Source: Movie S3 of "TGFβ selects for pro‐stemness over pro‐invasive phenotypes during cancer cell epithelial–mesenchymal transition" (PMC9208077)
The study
The authors made a mouse breast cancer line (Py2T) carrying red fluorescent protein (RFP, tdTomato) under the E-cadherin promoter, so red reports activity of an epithelial gene. They use it to follow EMT and its reversal in 2D culture, in floating 3D spheres (mammospheres) and in animals.

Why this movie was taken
To watch living mammospheres after transfer from non-adherent culture to a surface they can attach to. Cells were pre-treated with TGFβ1 in 2D for 7 days, grown as spheres for 5 days, then filmed on a glass-bottom dish with or without 5 ng/mL TGFβ1. Grey is differential interference contrast (DIC), red is RFP. Two fields are side by side, presumably the two conditions; no label in the frames shown says which is which. Methods give one image every 8 min for 55 h in total; the file has about 273 distinct frames, fewer than that implies, so exact frame timing is uncertain. No clock or scale is visible in the frames shown.

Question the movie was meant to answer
How do the spheres, their cells and the RFP signal behave over time on an adhesive surface, and does this depend on added TGFβ1?

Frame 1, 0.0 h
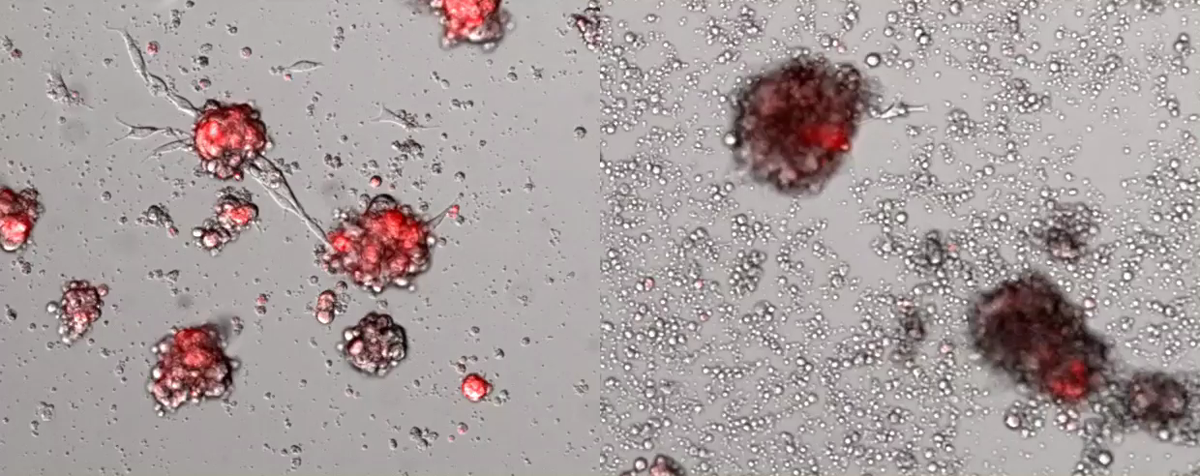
These mammospheres are clusters of Py2T breast cancer cells held together by cell-cell adhesion. In epithelial cells generally, E-cadherin provides much of that adhesion, while TGFβ acts through Smads and repressors such as Snail and Zeb to silence its gene and favour spindle-shaped, motile cells. RFP here reports E-cadherin promoter activity rather than the protein itself, and because tdTomato is stable, its loss should lag behind promoter shut-off. The glass gives cells an integrin-binding alternative to their neighbours, so the experiment asks whether they stay together or crawl out, and whether continued TGFβ1 changes that choice or the reporter.

The two populations already differ. In one field, small, lumpy spheres carry strong but patchy RFP, so many cells have probably regained epithelial transcription after the earlier TGFβ1 treatment. Attachment has begun: elongated cells with little visible RFP extend from one sphere, some reaching a neighbouring sphere. In the other field, larger, compact spheres are mostly RFP-low, each with a confined RFP-high patch, perhaps a clone or local niche, and only one shows an obvious outgrowth. Their thickness may hide some signal. The many small round bodies around them are probably dead cells and fragments. Condition cannot be assigned from this alone.

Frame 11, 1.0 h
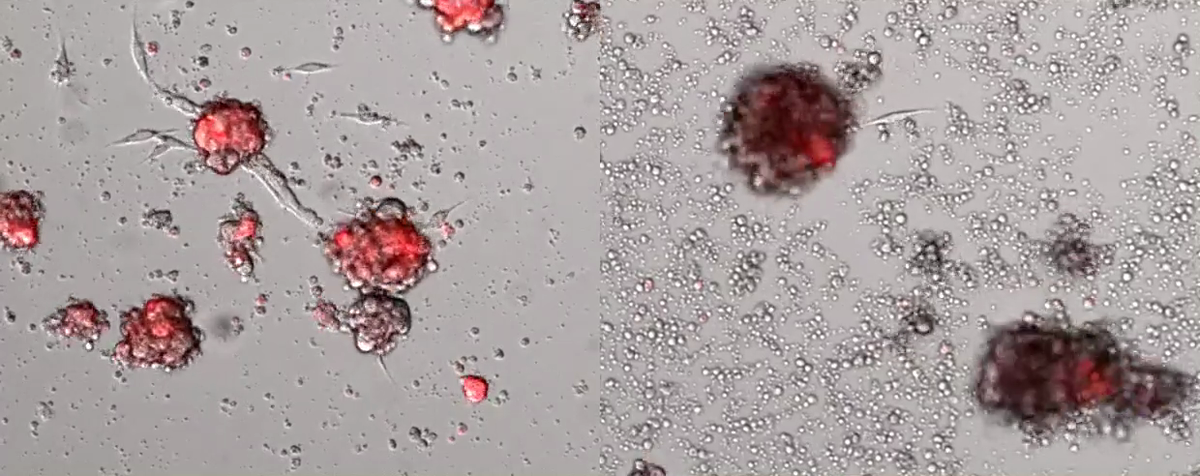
The mammospheres are gaining their first traction on the glass, but most are still loosely held and move as whole units. In the RFP-rich field, the RFP-low sphere closes on its larger RFP-high neighbour until they touch, and a thin protrusion appears on its far side. Another sphere shifts toward a small cluster. Pulling by adherent cells probably contributes, though drift is possible. Nearby, two isolated ragged cells flatten into spindles, consistent with integrin adhesion and actin-driven spreading.

In the other field, the cell leaving the round sphere lengthens into a slender process early on, while the elongated aggregate swings abruptly late in the interval and ends up against its smaller neighbour. The surrounding debris mostly stays put, so this was a local movement; a sudden release of tension at a weak attachment is my guess. Its RFP-high patch turned with it, so those cells remain bound together. RFP shows no clear change in either field, as expected for a stable reporter over an hour.

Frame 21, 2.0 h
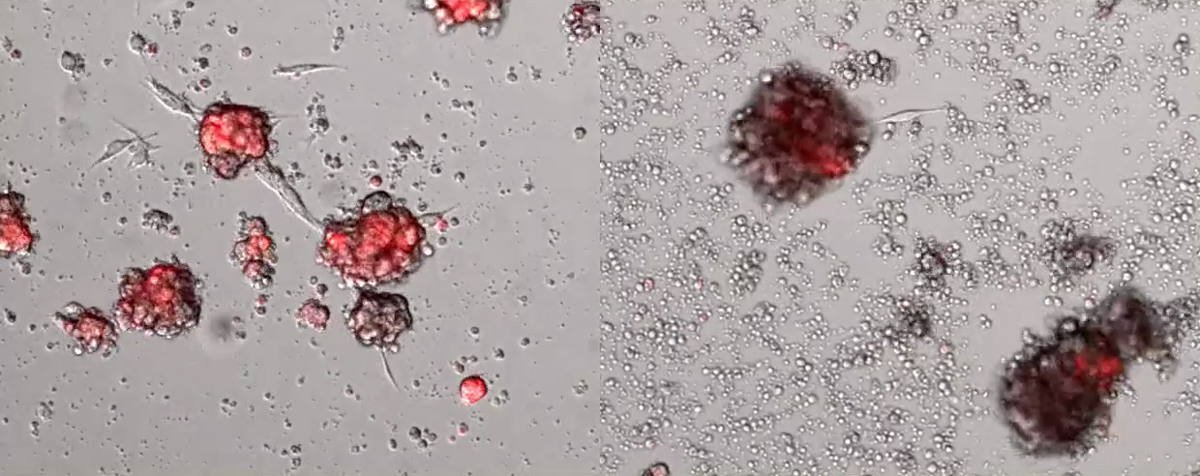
Single cells are now testing whether to leave the RFP-rich spheres, and some are rounding up, probably to divide. The branched cells beside the upper sphere separate from it by about 1.3 h, leaving an RFP-low, multi-protrusion group on its own. The long process reaching away from the same sphere is a chain of cells: it holds until 1.8 h, then its outermost cell draws in and rounds up in place by 1.9 h, leaving thin fibres on the glass and a shorter spindle at the sphere. A nearby isolated cell rounds up over the same step. Mitotic entry would fit, because in other adherent cells focal adhesions are disassembled as the cell rounds (PMC9106588); simple loss of grip would look similar so far. The bridge to the neighbouring sphere persists, so some contacts bear load.

In the other field, the elongated aggregate swings again between 1.3 and 1.5 h as one body, its smaller partner blurring as if lifted off the glass. Cell-cell cohesion therefore still exceeds attachment. This repeat supports weak anchoring, though passive disturbance remains possible. The round sphere shifts toward its outgrowth, perhaps pulled by it. RFP shows no consistent change in either field.

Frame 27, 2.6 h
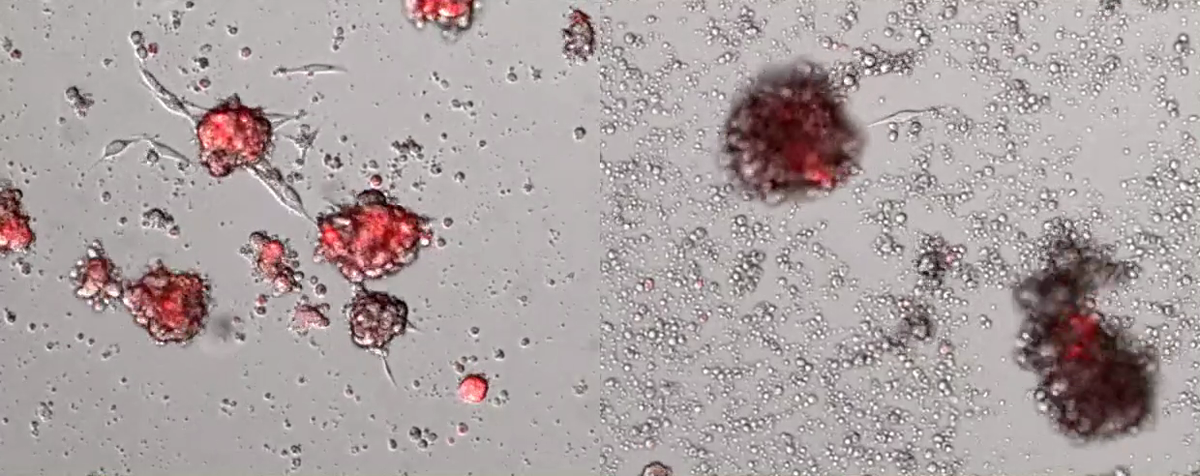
A cell at the end of the RFP-rich upper sphere's outgrowth divides on the glass. The distal cell that had rounded up becomes two round daughters by 2.3 h, and they still sit side by side, beginning to lengthen, at 2.6 h while the spindle behind them extends toward them. The isolated cell that rounded with it shows a second body by 2.4 h, perhaps another division, though attached debris blurs this. Cells that leave these spheres therefore still proliferate. New short processes also appear on the sphere's other flank. The detached branched cell from my last note now looks like at least two RFP-low cells. They separate by 2.2 h, and one then stretches back to, or close to, the sphere, so detachment may not be final; no rounding precedes this, so overlapping cells moving apart is likelier than division there. Lower down, a small cluster pivots around its larger neighbour without separating, so their mutual adhesion outlasts their grip on the glass.

In the other field, the elongated aggregate tilts slowly until its smaller lobe meets a loose cluster around 2.4 h, then swings sharply between 2.5 and 2.6 h. The lobes and RFP-high patch stay together. The new contact may act as a pivot, although drift could contribute. The round sphere also turns slightly, while its outgrowth persists. RFP shows no sustained change.

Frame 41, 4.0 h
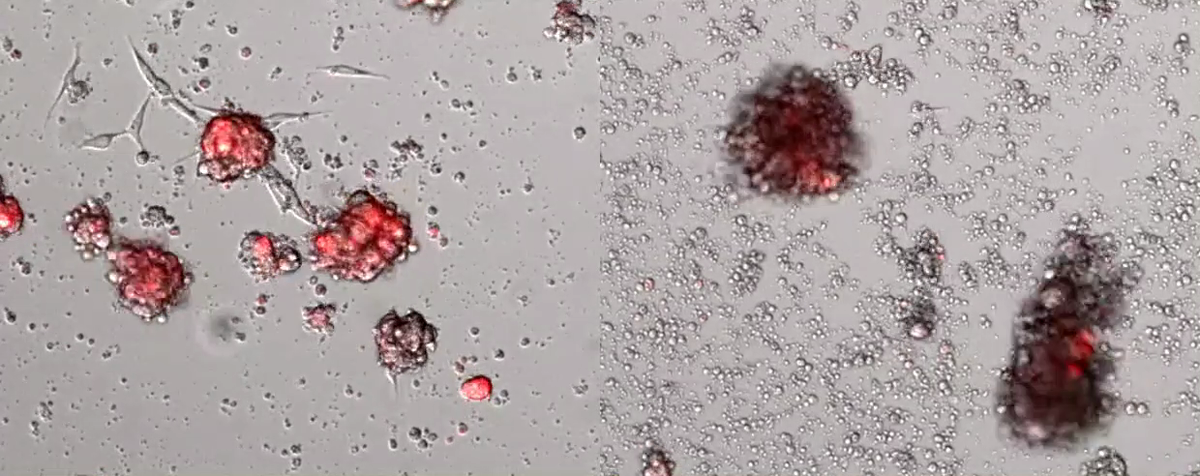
Division and renegotiated attachment now proceed together. In the RFP-rich field, the daughters at the end of the upper sphere's outgrowth stretch out again by 2.9 h and rebuild it, so the loss of that process was temporary. The RFP-low sphere lets go of its larger partner between 2.8 and 3.1 h and moves off as its far protrusion shortens, so their touching was not yet firm adhesion. The bridge to the upper sphere holds and shortens as the two spheres draw closer, consistent with contractile pulling. A ragged isolated cell respreads into a long spindle from about 3.1 h. The RFP-low cell near the sphere first retracts, then extends branches again. The small cluster blurs at about 3.4 to 3.8 h, probably lifting, then resettles beside its neighbour.

In the other field, the cell forming the round sphere's only obvious outgrowth rounds up by 2.9 h and has become two round cells by 3.2 h, so it divides rather than simply retracting. The daughters stretch into a thin line that reaches the sphere at 3.4 to 3.6 h; by 4.0 h that link is gone and a short-processed cell remains out on the glass. Cells there can thus leave and multiply too. The elongated aggregate turns gradually back, its lobes and RFP-high patch still together. RFP shows no sustained change.

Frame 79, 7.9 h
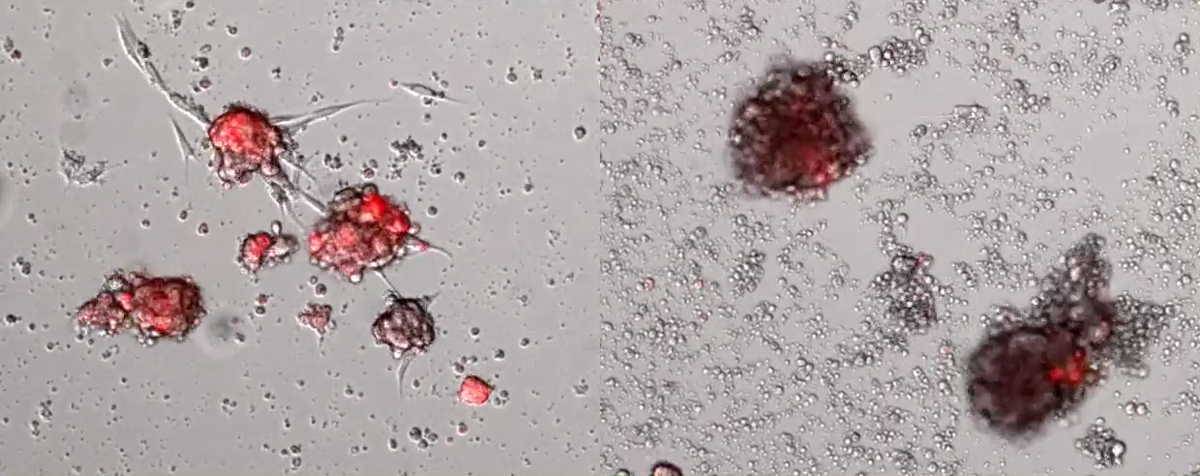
Cells from the RFP-rich spheres now hold the glass well enough to sustain long outgrowths. The upper sphere keeps its far outgrowth and sends a spindle along its other flank that lengthens mainly after 6 h. Its larger neighbour puts out a process from about 5.4 h. An RFP-low process from the RFP-low sphere nears that neighbour by 6.6 h, meets it by about 7.2 h and persists, so the pair that separated earlier is reconnected. Integrin-based traction probably drives this, while cohesion keeps the sphere cores intact. Lower down, the joined small and large clusters swing together after 7.3 h, still weakly anchored.

In the other field, cohesion still dominates. The elongated aggregate's main lobe becomes rounder and better defined as it tilts, its RFP-high patch still in place, and two loose clusters nearby draw together by 7.9 h, suggesting compaction. The cell left beside the round sphere stretches out from about 4.6 h, and a second slender cell reaches toward it from the sphere by 6.0 h. They meet end to end, but from about 7.4 h the pair shortens and gathers small round bodies around it, so spreading there is being reversed. RFP becomes patchier in the larger RFP-rich sphere, but cell rearrangement or focus could explain that.

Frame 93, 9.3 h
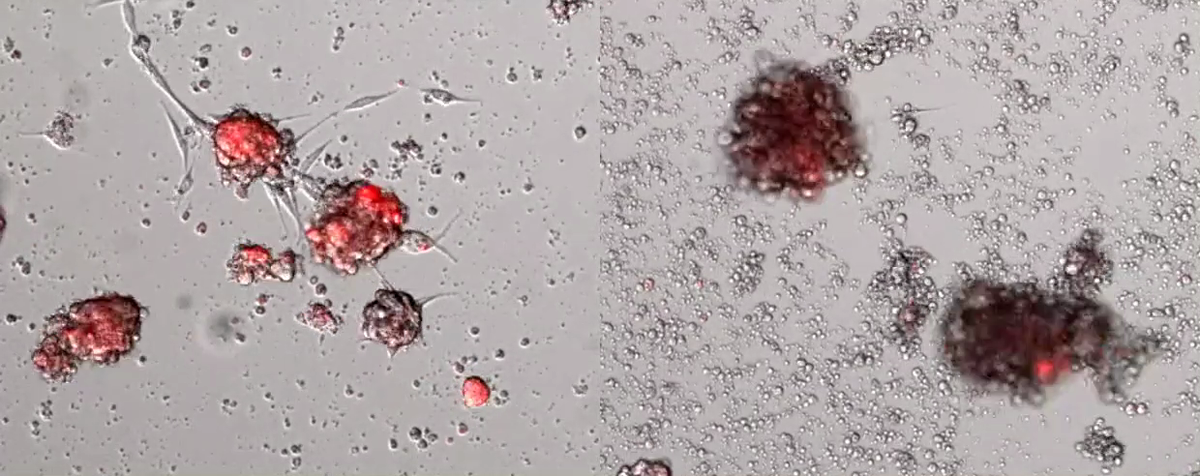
Cells in the RFP-rich field are starting to move outward along their anchored processes rather than only extending them. On the upper sphere's flank, a spindle body advances away from the core, leaving a thin trailing connection, and an RFP-low cell on another side shifts outward. By 9.3 h a cell bulges from the larger sphere along its existing process. Integrin-based traction probably outpaces local cell-cell adhesion, while the cores stay cohesive. Grip remains uneven: the RFP-low sphere loses its lower process by 8.4 h but has another by 9.3 h, the isolated ragged cell spreads and then contracts again, and the joined clusters still swing as one.

In the other field, the elongated aggregate tilts, fastest after 8.8 h, and pulls away from a loose cluster that stays behind, so that contact was weaker than cohesion within the aggregate. Its RFP-high patch looks smaller, but rotation could explain this. The slender cells beside the round sphere finish contracting at about 8.1 h, lose their grip and recoil with the debris into a small clump nearer the sphere. That clump extends a fine process again from about 8.4 h, so its cells survive and can still spread.

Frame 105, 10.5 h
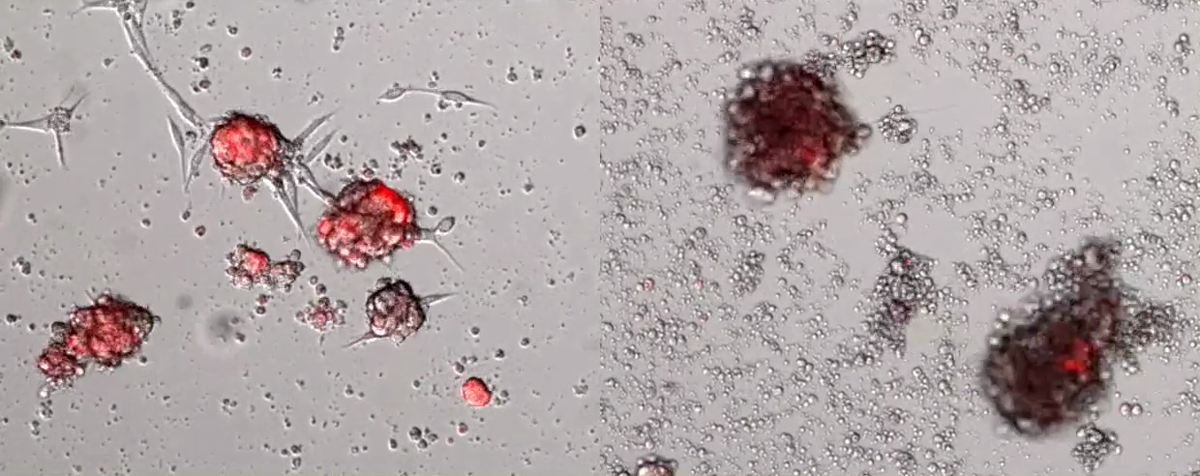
A cell at the RFP-rich upper sphere now completes its departure: the flank spindle that was trailing a thin connection loses it by about 10.1 h and lies free, stretched toward the isolated spindle ahead of it. Migration thus converts one outgrowth into an RFP-low single cell, while shorter processes remain at the sphere. A cell at the larger sphere's edge also moves outward and spreads as a spindle by 10.1 h, then shortens into an oval by 10.5 h, perhaps rounding up to divide. Both cores look rounder, perhaps because cortical tension is compacting the cells left behind, though focus may contribute. The RFP-low sphere keeps processes on the glass, but its link to the larger sphere is no longer evident by 10.5 h. The isolated ragged cell respreads from about 10.1 h.

In the other field, the elongated aggregate swings again, fastest after 10.1 h, and its smaller lobe lines up with an adjoining clump that may act as a pivot. Its RFP-high patch broadens by 9.5 h and stays bright, favouring rotation over reporter loss for the earlier shrinkage.

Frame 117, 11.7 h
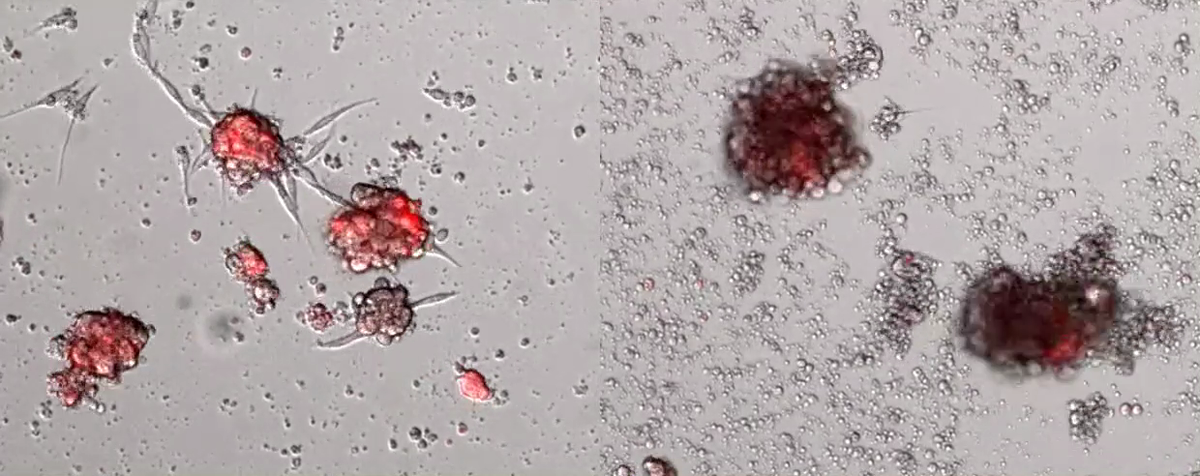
Cells that have moved out from the RFP-rich spheres are dividing. The cell at the larger sphere's edge rounds up fully by 10.7 h, free of its process, and is two round daughters by 10.9 h; they settle back against the neighbouring outgrowth by 11.7 h. Beyond the upper sphere, the isolated spindle rounds up at 11.4 h and has split into two by 11.6 h, while the spindle linked to it by a thin thread is drawn in alongside. Rounding here therefore marks mitosis, not loss of the cells, and adds to the dispersed RFP-low population. In Py2T cells generally, TGFβ was reported to cause no significant cell-cycle arrest (PMC3492491), so division does not show which field this is. Meanwhile the upper sphere's flank outgrowth lengthens, and a spindle on the opposite flank stands alone by about 11.1 h. The isolated ragged cell extends a long process. A small RFP-high body beside the spheres becomes irregular and pointed, its reporter still bright.

In the other field, the elongated aggregate shifts slowly, then swings sharply after 11.5 h, leaving much of the loose granular clump behind. That clump was therefore only weakly bound. The aggregate's RFP-high patch travels with it, so cohesion again outlasts attachment.

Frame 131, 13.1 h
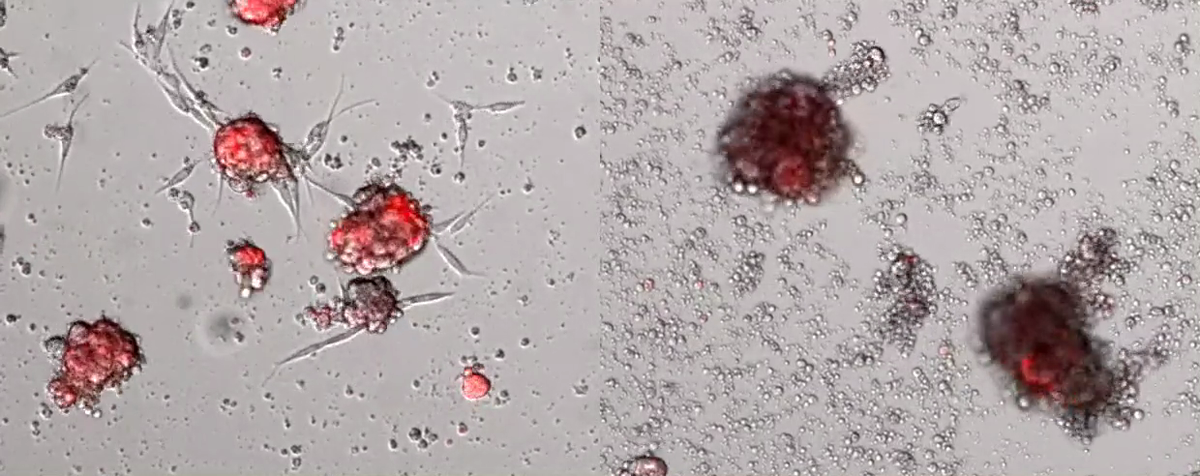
The new daughters in the RFP-rich field respread, so division feeds dispersal on the glass. Beyond the upper sphere, the rounded cells re-extend from about 12.1 h and, with the spindle drawn in beside them, sort out into branched and spindle-shaped RFP-low cells by 13.1 h. At the larger sphere's flank, the cells that had just divided flatten from 11.8 h, and two spindles reach outward there by 12.7 h. The isolated ragged cell resolves into two separate spindles. The RFP-low sphere gathers in a small RFP-high cluster and touches the larger sphere again, while holding long processes, so adhesion and spreading coexist. The small RFP-high body rounds up by 12.4 h, so its point was transient. Another RFP-high sphere moves into view from 12.2 h, evidently still mobile.

In the other field, the elongated aggregate swings most between 12.4 and 12.9 h, and its smaller lobe meets another loose clump. Its RFP-high patch stays bright and in place. The round sphere's outline smooths, perhaps from compaction. From the clump nearby, a slender cell body slides out along its fine process by 12.9 h, but is back against the clump at 13.1 h. Cohesion still dominates there.

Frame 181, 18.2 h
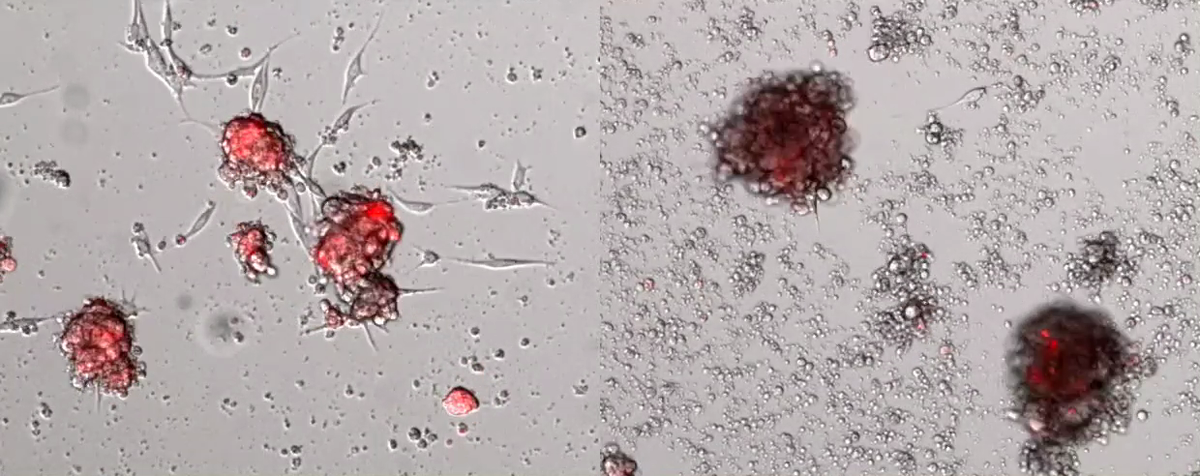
Traction in the RFP-rich field now pulls spheres together while also carrying cells away from them. The larger sphere moves toward the upper one along their bridge, and the RFP-low sphere tucks in tightly beneath it as its longest process is lost around 16.5 h; actomyosin contraction along these tethers is the likely cause. Meanwhile, the upper sphere's flank spindles part from the core by about 16.5 h, and a long RFP-low spindle lies free beyond the larger sphere by 18.2 h. The outlying RFP-high sphere sprouts a process from about 14.9 h and has several by 18.2 h, so strong reporter signal in a sphere does not exclude outgrowth.

In the other field, the elongated aggregate swings sharply by 14.9 h, then rounds up and leaves a loose clump behind. Its RFP-high patch narrows, though rotation or thickness could explain that. The round sphere sheds its attached clump by 16.5 h and its outline roughens, weakening my compaction reading. A slender RFP-low cell separates from a nearby small clump by 16.5 h, so escape is possible there, but rare.

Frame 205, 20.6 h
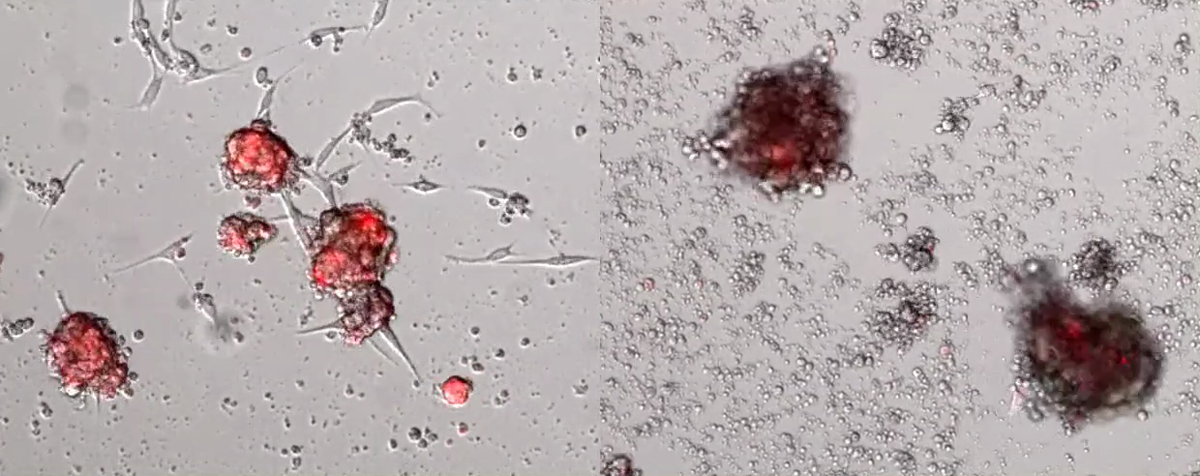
Cells leaving the RFP-rich spheres keep spreading on the glass, while the spheres' cores tighten. An RFP-low cell beside the larger sphere rounds at about 18.4 h, stretches out by 19.0 h without dividing, and ends up as one of two spindles lying end to end. The RFP-low sphere extends long processes downward from about 19.4 h. The upper sphere becomes rounder and smoother, probably through cortical contraction and cell-cell adhesion. The outlying RFP-high sphere extends a process by 19.0 h, then has withdrawn it by 20.6 h, so its grip remains reversible.

In the other field, the escaped slender cell divides: it rounds up beside the clump by 19.5 h and is two round daughters by 19.9 h. One begins to lengthen at about 20.3 h, and both lie next to the clump by 20.6 h. Its disappearance as a spindle was therefore mitosis, and cells there can proliferate on the glass as well. The large aggregate reveals a trailing lobe that swings abruptly after 20.2 h, as the aggregate loses contact with a neighbouring clump. Its earlier rounding may therefore have been a change in viewing angle rather than compaction. Its RFP-high patch looks scattered, which rotation and thickness could explain without promoter change.

